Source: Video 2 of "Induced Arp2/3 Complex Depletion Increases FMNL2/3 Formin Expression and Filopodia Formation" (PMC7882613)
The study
The authors use mouse embryonic fibroblast lines in which both copies of Actr3, the gene for the Arp3 subunit of the actin-branching Arp2/3 complex, are floxed. The cells stably express a tamoxifen-inducible Cre recombinase, so the gene can be deleted acutely. The authors test what this does to the cell edge, spreading, migration and division.

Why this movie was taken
It is part of the wound healing assays of collective migration. Actr3 fl/fl fibroblasts (clone Arp3.5) form a monolayer on fibronectin-coated glass, in full medium, and a cell-free gap is made with a removable silicone insert or a pipet tip (which one was used here is not stated). Left panel: vehicle control (DMSO/EtOH). Right panel: tamoxifen-treated (routinely 96 h, to delete Actr3). Phase contrast, 20x objective, no fluorescent marker; the methods give 12 frames per hour. The clock at the bottom right of each panel shows hours and minutes, running from 00:00 to about 20:40. Scale bars at bottom left, 50 µm.

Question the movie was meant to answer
How do cells at the wound margins behave over time with and without acute Actr3 deletion, and does the gap change differently in the two panels?

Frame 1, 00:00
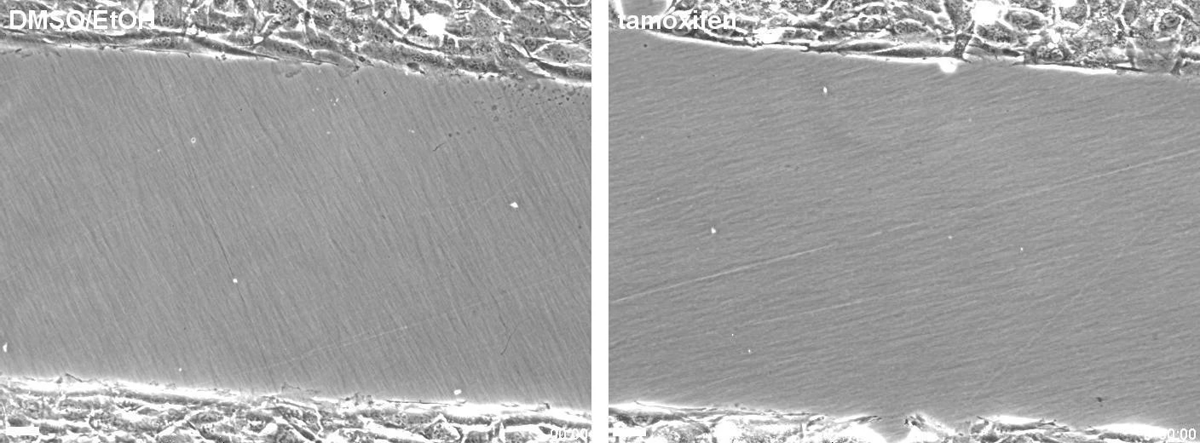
Two sheets of mouse fibroblasts face each other across bare fibronectin-coated glass, and in both conditions the margin cells have not yet begun to migrate. Normally, losing neighbours on one side frees a fibroblast to polarise into the open space. Rac signalling activates the WAVE complex, which switches on Arp2/3. Arp2/3 then nucleates branched actin that pushes out a broad, flat lamellipodium, while integrins grip the fibronectin and myosin II pulls the cell body forward. Deleting Actr3 removes the Arp3 subunit, so the tamoxifen-treated cells should have to advance with what remains, such as formin-built bundles, filopodia and contractility. The experiment asks how well that replaces branched actin at the margin.

At 00:00 both gaps are free of cells, but not quite equal: the control gap is about 490 µm wide and the tamoxifen gap nearly a tenth wider, so closure is best judged against each starting width. The front-row cells lie mostly elongated along the margin, and a bright phase halo marks their edges as thick and steep, with only a few small thin protrusions at the control margins. The straight borders and width near half a millimetre probably reflect the removable insert, though a scratch is not excluded. A few rounded, refractile cells sit on or in the sheets, and could be dividing, loosely attached or dying. Nothing yet distinguishes the genotypes by their behaviour, since motility has to be read from later frames.

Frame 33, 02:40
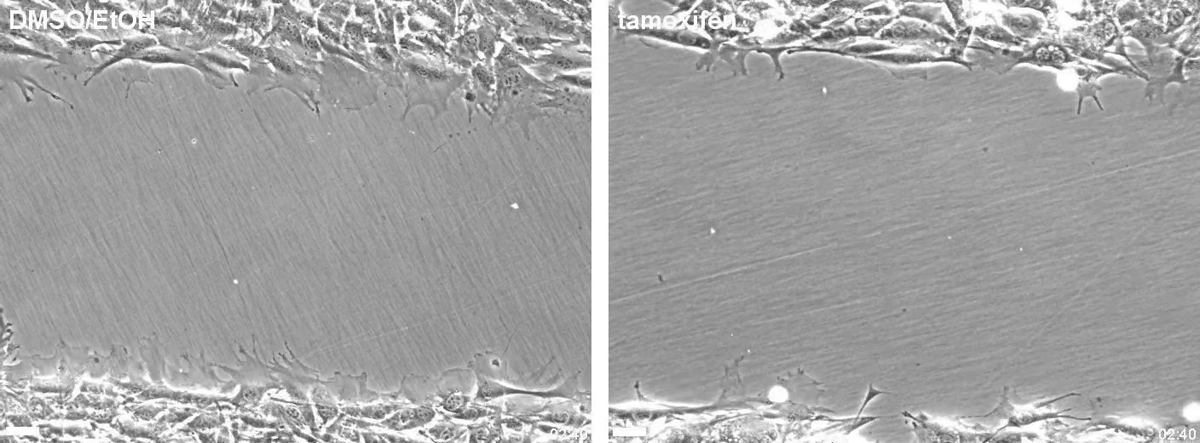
Margin fibroblasts have polarised into the free space and begun protruding, but control cells do so along much more of the edge. Thin extensions appear there within the first hour, fast enough that the cells are probably redirecting existing Rac and actin machinery. By 02:40 thin, flat sheets and pointed extensions fringe much of both control margins, while the cell bodies have advanced only modestly.

The tamoxifen-treated cells are not inert: isolated cells send out narrow or forked processes, one growing two stiff-looking prongs with a concave edge between them. Sheets are not absent either. A tall, thin flap stands out from the lower margin by 01:00, then shrinks, and by 02:20 a neighbour has spread a faint sheet with a spiky rim. Long stretches of margin still remain smooth and haloed. This fits much reduced branched actin, with formin-built bundles probably extending the tips and contractility drawing in the membrane between them, while the sheets mean either Arp2/3-independent spreading or some cells that kept Arp3. Some control cells also show pointed, concave edges, so shape alone does not separate the genotypes.

Several rounded tamoxifen-treated cells shift or vanish between frames, suggesting loose or detached cells rather than mitoses.

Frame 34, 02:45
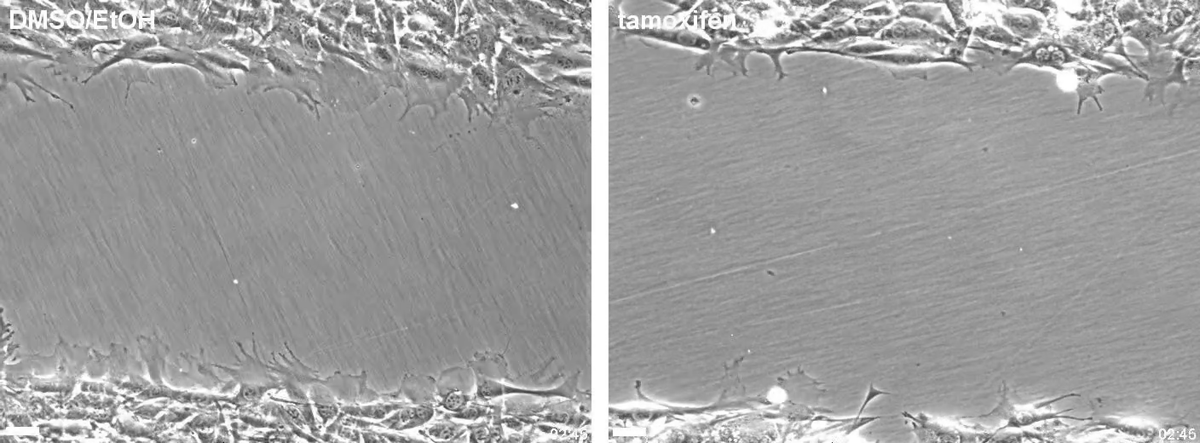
Control margin cells are remodelling their leading edges faster than they are moving. Along the lower control margin, several fibroblasts hold broad, thin lamellae on the fibronectin. In one of them, dark, thickened folds that occupied part of the front now run along most of it, and a neighbour has darkened at one corner, yet neither front gains clear ground. These folds look like membrane ruffles. They probably form where actin keeps pushing but new adhesions do not hold, so the lamellipodium lifts and folds back. In other fibroblasts, ruffling of this kind depends on Rac and Arp2/3.

The tamoxifen-treated margin barely changes: the forked processes keep nearly the same shape and reach, and the smooth stretches stay smooth. That fits an edge with little branched-actin turnover, but five minutes is too short to show that these cells are stalled. Neither gap has measurably narrowed, so this interval shows a difference in edge activity, not yet in migration.

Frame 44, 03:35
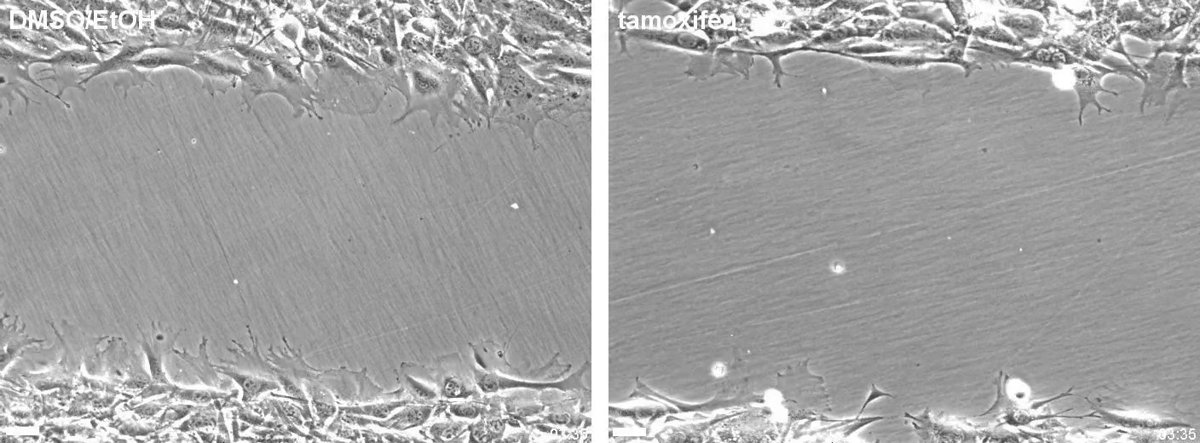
Control margin fibroblasts are slowly turning their protrusions into spread area. Thin lamellae along the upper margin become broader and reach slightly further, and one cell at the lower margin widens its fan while curved, fold-like ridges persist behind its front. The cell bodies lag behind, suggesting that branched-actin protrusion and new adhesion currently outpace actomyosin traction on the bodies. One control cell inside the upper sheet rounds up and becomes refractile, possibly entering mitosis, though division has not been seen.

Some tamoxifen-treated cells do extend: a forked process at the upper margin lengthens and a neighbour reaches further out, both still tapered with concave sides. This weakens the impression of stalling from the five-minute interval. Linear actin bundles or microtubules could drive such growth. A few thin, ragged sheets also persist at both tamoxifen margins but gain little ground, and much of the edge stays smooth; a small triangular cell hardly changes.

Refractile bodies appear in the open gap and change place abruptly, so they are probably drifting detached cells, not migrating ones. Both gaps remain wide: the control gap has lost roughly a tenth of its open area, the tamoxifen gap only a few per cent.

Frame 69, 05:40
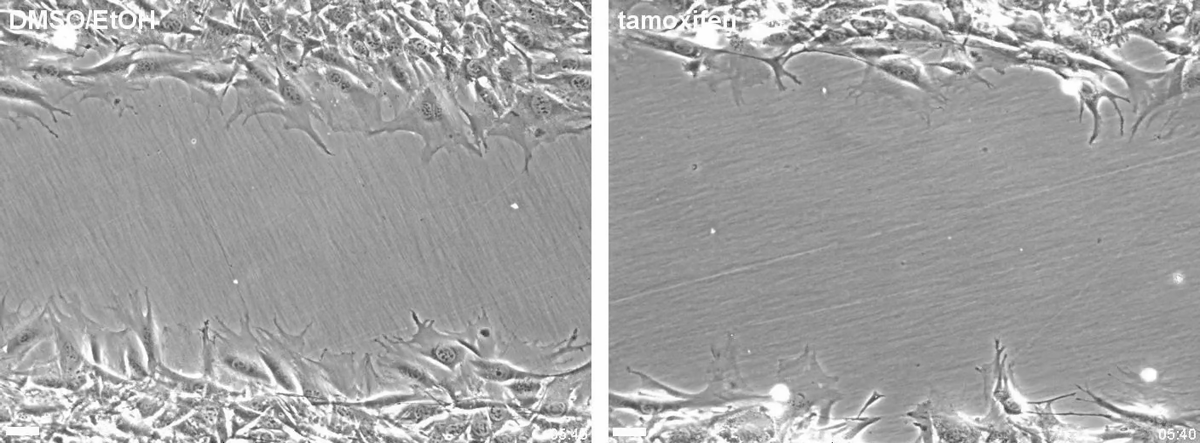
Control fibroblasts have moved from probing to migrating: cell bodies now follow their protrusions. At the lower margin, many front-row cells that lay along the edge now point into the gap. At both margins nuclei sit further forward, and this gap has lost more than a quarter of its open area. Traction is probably catching up, as adhesions under the lamellae mature and myosin II pulls the bodies onto them. Advance is uneven. One stretch of the upper margin stays parallel to the edge while its lamella extends, crumples into dark folds around 04:40, then re-extends, suggesting protrusion whose adhesions fail and re-form.

Tamoxifen-treated cells advance more locally. One upper cell lengthens several prongs, another spreads a faint fan before its body and shifts forward behind it, and a lower cell raises a tall, spiky process, while the small triangular cell gains no ground. At the lower margin the ragged, faint sheets change shape but keep roughly the same reach, so thin protrusion is not abolished yet does not carry this margin forward; incomplete deletion or Arp2/3-independent actin could explain them. That gap has lost only about a tenth of its open area, making a migration difference now visible.

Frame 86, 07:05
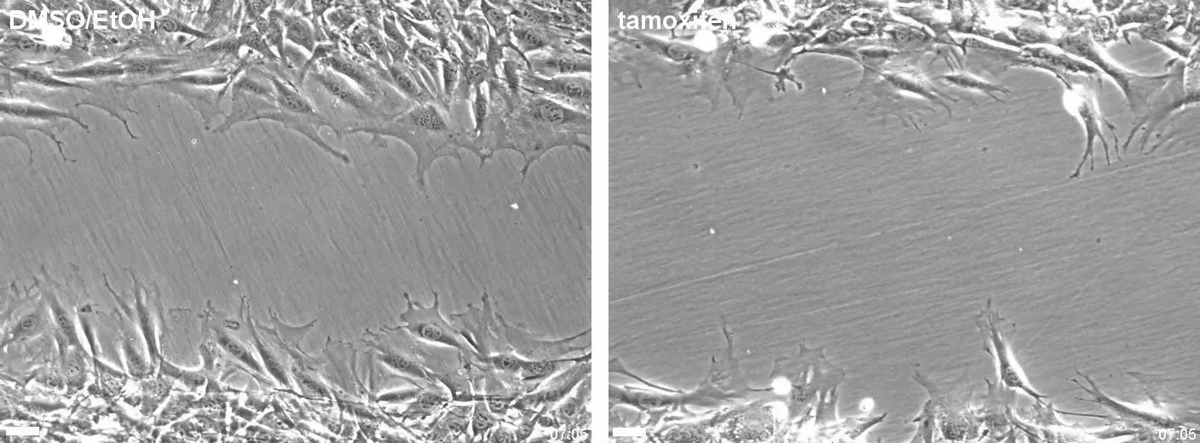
Control fibroblasts keep gaining ground on both sides. At the lower margin, spindle-shaped cells carry their bodies further forward behind their protrusions. At the upper margin, neighbouring lamellae spread into a broader, nearly continuous front with smooth concave arcs between anchored points. Contractile bundles probably span those arcs, so concave edges clearly do not require Arp3 loss.

Tamoxifen-treated cells advance mainly as individuals. One upper cell extends a prong whose tip flares, thins and grows knobby before several long prongs splay out by 07:05. Its granular, nucleated body, with a separate bright sphere stuck beside it, moves only about 30 µm toward the gap, so reach still exceeds displacement. Linear actin and microtubules could sustain such growth, with poor adhesion or traction limiting the body. The tall, spiky lower cell becomes a spindle and also shifts its body forward, showing that these cells can still migrate. The small triangular cell retracts into a refractile spindle by 06:10 and a sphere by about 07:00; mitosis, detachment and death remain possible. The tamoxifen gap is still clearly wider.

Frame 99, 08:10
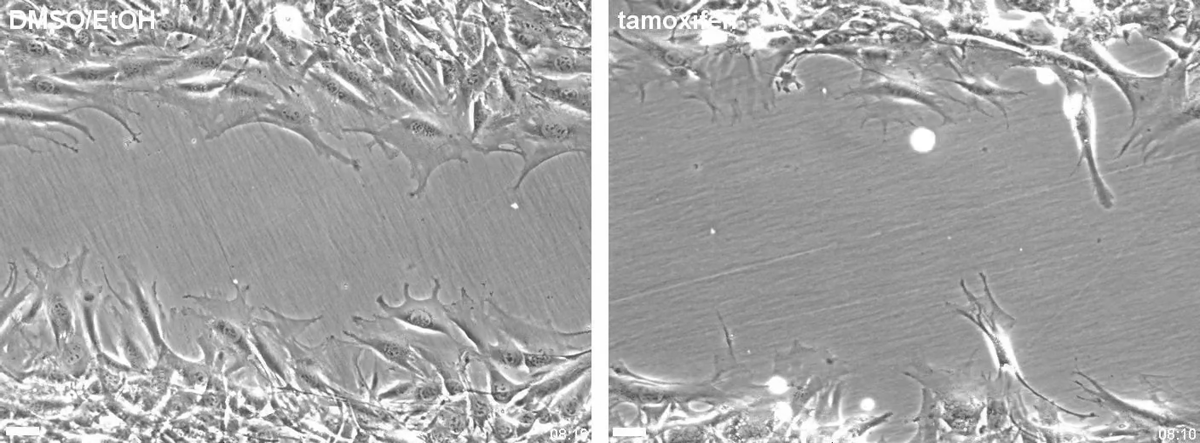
Control fibroblasts continue a modest, broad advance from both sides. At the lower margin, neighbouring cells extend flat lamellae with several anchored points, and some nuclei follow, so traction is still turning protrusion into displacement.

In the tamoxifen-treated population, the upper pronged cell shifts from splayed exploration to one dominant process. The winner is not the longest prong but a shorter neighbour, whose tip swells at 07:15, overtakes it by about 07:30, turns knobby and reaches well into the gap as a smooth, thick extension by 08:10, while the side prongs shorten or disappear. Its granular body is drawn into the base, moving roughly 15–20 µm; the adjoining bright sphere stays near the margin. Probably the favoured process keeps its adhesions and microtubules while contractility withdraws the others, which would allow polarisation without a broad lamellipodium. Elsewhere along the upper margin, thin ribbed sheets spread between cells, so some broad protrusion persists.

The lower spindle cell carries its body forward behind a forked front, but draws out a long tail, suggesting that rear adhesions release slowly. Two rounded cells at this margin neither divide nor respread over 65 minutes, making ordinary mitosis less likely.

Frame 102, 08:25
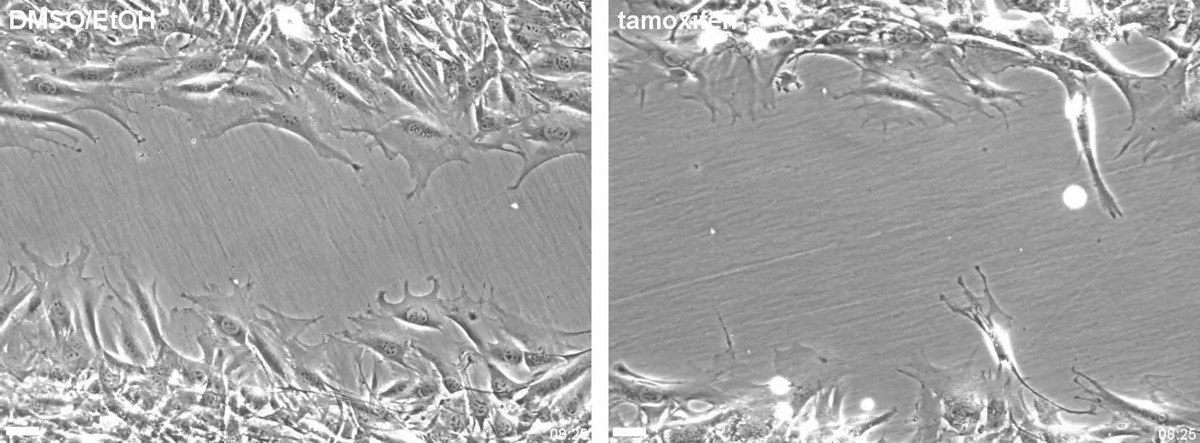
The upper tamoxifen-treated cell keeps extending its dominant process, with its growth confined to the tip. The process gains roughly 20 µm in 15 minutes, between 1 and 1.5 µm per minute, while its smooth, club-like end becomes darker and frayed. The shaft stays narrow and does not spread sideways. Formin-built bundles and microtubules could support this advance, with the frayed end probably testing new adhesions. The granular body at the base barely follows, so traction on it is still weak or its rear still held; the bright sphere alongside is a separate rounded cell and says nothing about traction.

The lower spindle cell also remodels its front, separating its fork into three clearer prongs, but its body moves little and its tail stays attached. The round body in the gap travels tens of micrometres between frames, which supports drift of a detached cell.

Control lamellae change shape slightly, with no clear gain in ground. This short interval adds little to the difference in gap width.

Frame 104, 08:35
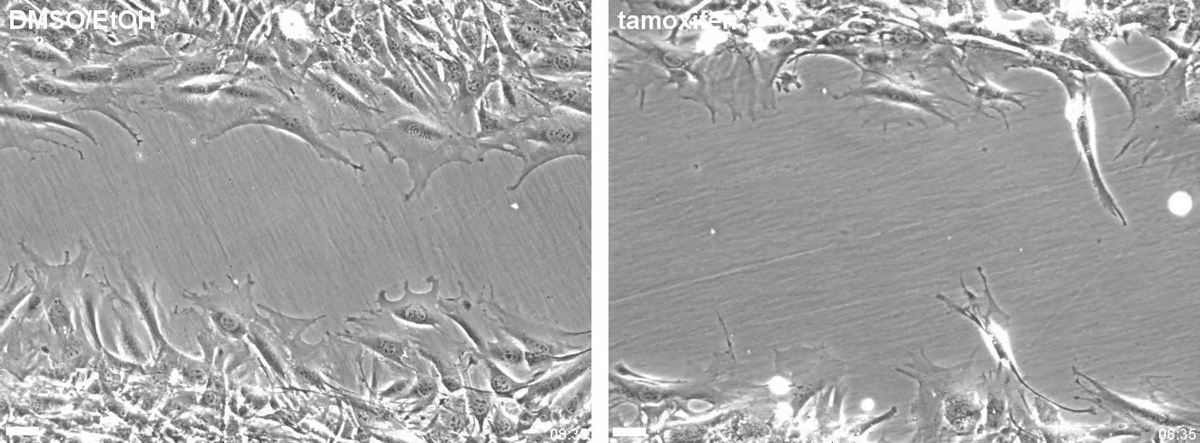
The upper tamoxifen-treated cell keeps elongating, and its frayed tip is resolving into a single leader. The two small prongs at the end were level at 08:25. One then advances over both five-minute steps while the other is left behind as a short spur. The gain is roughly 15 µm in ten minutes, so the pace of 1 to 1.5 µm per minute persists. The winning prong probably holds firmer adhesions and more formin-driven actin or microtubule growth, repeating on a small scale the earlier selection of one main process. The granular cell body at its base scarcely moves, so this is still reach without displacement.

The lower spindle cell keeps its forked front and attached tail with no clear body movement. The round body reverses course and travels over 100 µm in five minutes, far too fast for fibroblast crawling, which confirms passive drift.

Control margins show only minor edge changes, and neither gap narrows measurably.

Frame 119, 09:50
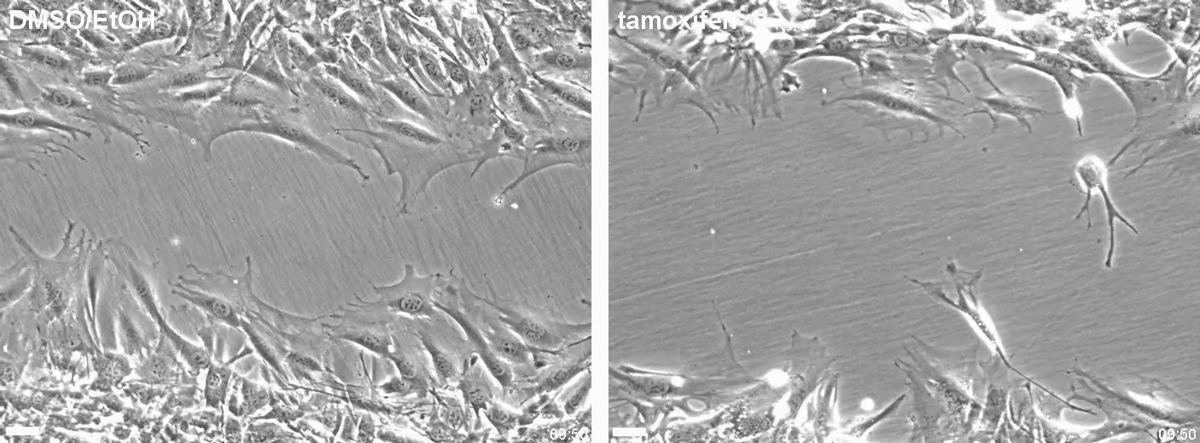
The upper tamoxifen-treated cell has finally converted reach into displacement. Its tip gains ground until about 09:10. The granular cell body then leaves the margin, moving very roughly 60 µm over the interval, slightly more than half of it after 09:10. The rear narrows to a strand by 09:25 and has parted by 09:40, leaving a stub beside the bright rounded cell at the margin. Myosin-driven contraction against front adhesions probably built tension until the rear let go.

As its body arrives the cell rounds up, but stays anchored by prongs. Its front splits and one branch elongates, with no broad lamella. Without Arp3 it thus seems to alternate between stretching and pulling.

The lower spindle cell lengthens a prong and moves its body roughly 35 µm forward, tail still attached. Control cells creep forward on a broad front, with some nuclei following, so their gap remains clearly narrower, at about half its starting area.

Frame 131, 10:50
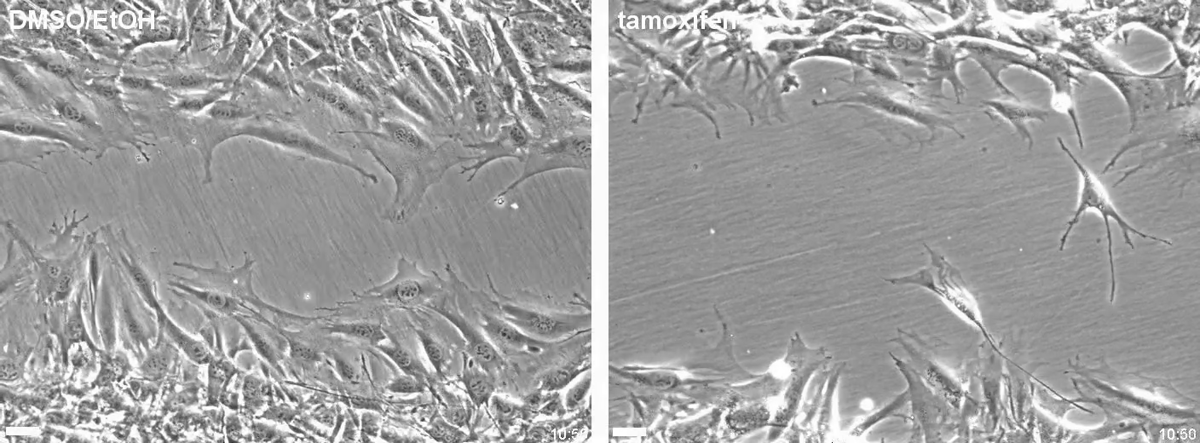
The upper tamoxifen-treated cell re-enters its stretching phase. It stays rounded but anchored until about 10:10, respreads by 10:20, and has one nucleated-looking body throughout, so this was not a division. Its front prongs persist, and the longest gains very roughly 50 µm over the hour, again near 1 µm per minute, while smooth concave arcs span the gaps between them. It also sends a new process back toward the margin it left, so its polarity is probably not firmly fixed. Formins and microtubules likely extend the tips as contractility eases.

The lower spindle cell does migrate, carrying its body very roughly 40–50 µm forward while its tail remains attached and stretches. Thin membrane webs its prongs, and a dark knob swells on one around 10:20–10:30, then disperses as that tip flares: probably a transient fold or bleb.

Control cells continue their broad, modest advance, with some nuclei following. The tamoxifen-treated margins are no longer still either: spindle cells at the lower margin turn their long axes into the gap, and over this hour their front narrows the gap about as fast as the control front does. Their gap stays much wider because they started late.

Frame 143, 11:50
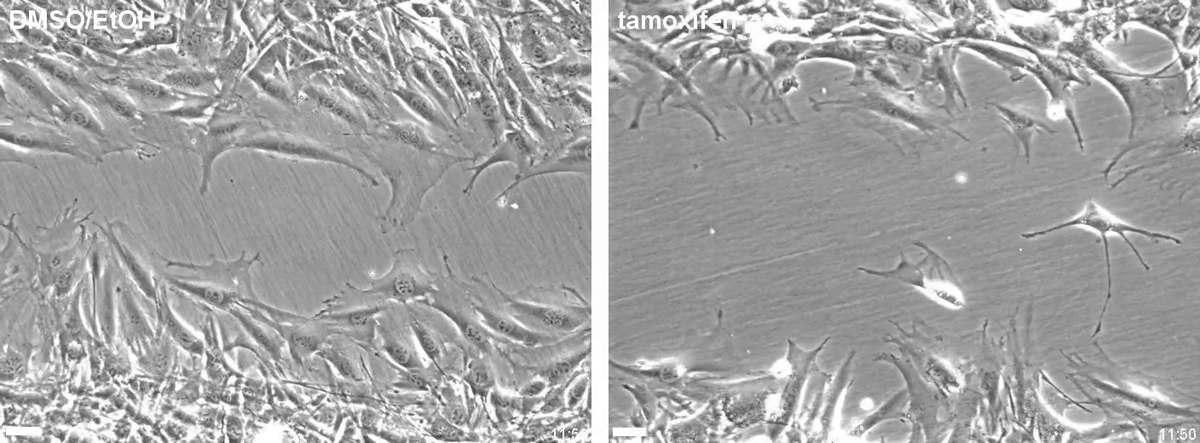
Both detached tamoxifen-treated cells resolve their rears, and both gain ground. The lower spindle cell stays tethered until 11:10. By 11:20 its tail has parted, leaving a strand toward the margin. The rear then draws up into a compact, refractile body. The body covers roughly 35 µm over the hour, no faster after the release than before it, while a front prong gains very roughly 40 µm. Contractility probably snapped or released the tail, so the rear anchor was not the only limit on the body: front adhesion or traction may also be weak.

The upper cell shortens its backward process stepwise and has nearly lost it by 11:50, so that process was a transient reversal of polarity. Its body moves about 40 µm farther into the gap, its longest prong again extends at about 1 µm per minute, and side prongs splay outward without a broad lamella. Stretching and body movement thus overlap here, rather than strictly alternating.

Control margins advance little this hour. One upper cell extends a concave-sided process while its nucleus stays put.

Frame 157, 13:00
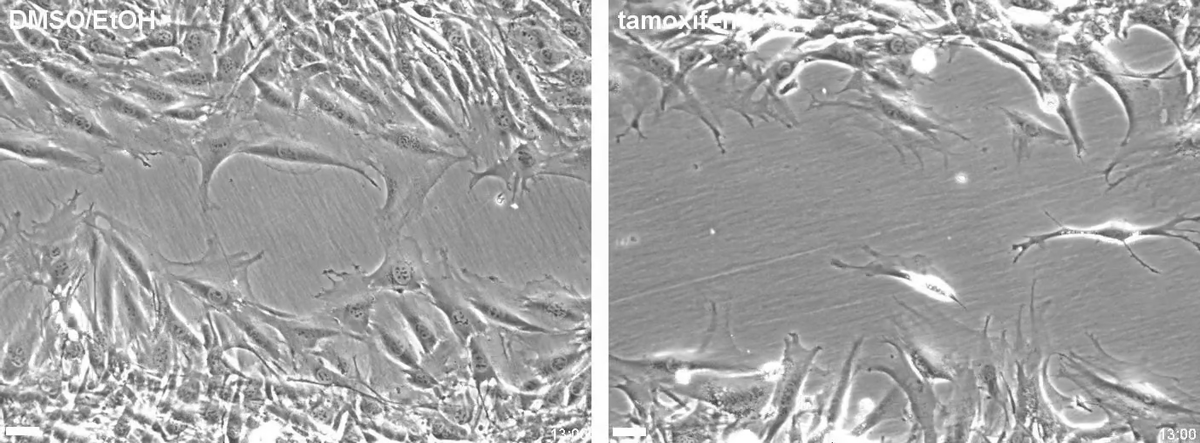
The upper tamoxifen-treated cell abandons its longest, gap-facing prong and repolarises along the gap. Its tip holds until about 12:05, then shortens to a knobby stub by 12:25, roughly 100 µm in 20 minutes. At 5–7 µm per minute that is several times faster than it grew, suggesting adhesion failure followed by contractile withdrawal. The stub is gone by 12:40, leaving a stretched, nearly bipolar cell with one oblique prong, whose lateral ends branch while its body barely advances. Reach without a lasting anchor thus costs it direction.

The lower cell draws its webbed side prongs into a ragged, thin sheet beside its remaining front process, which lengthens as the body moves modestly forward.

In the upper tamoxifen-treated sheet, a spread cell rounds up between 12:05 and 12:15, trailing fibres, and is a smooth sphere by 12:25. This could be mitotic entry, but no division has followed by 13:00.

Control lamellae from opposite margins join first. A frayed upper lamella and the thin edge of a lower cell close the last micrometres between 12:05 and about 12:25, and the contact widens into a membrane bridge by 13:00. Elsewhere these margins gain little.

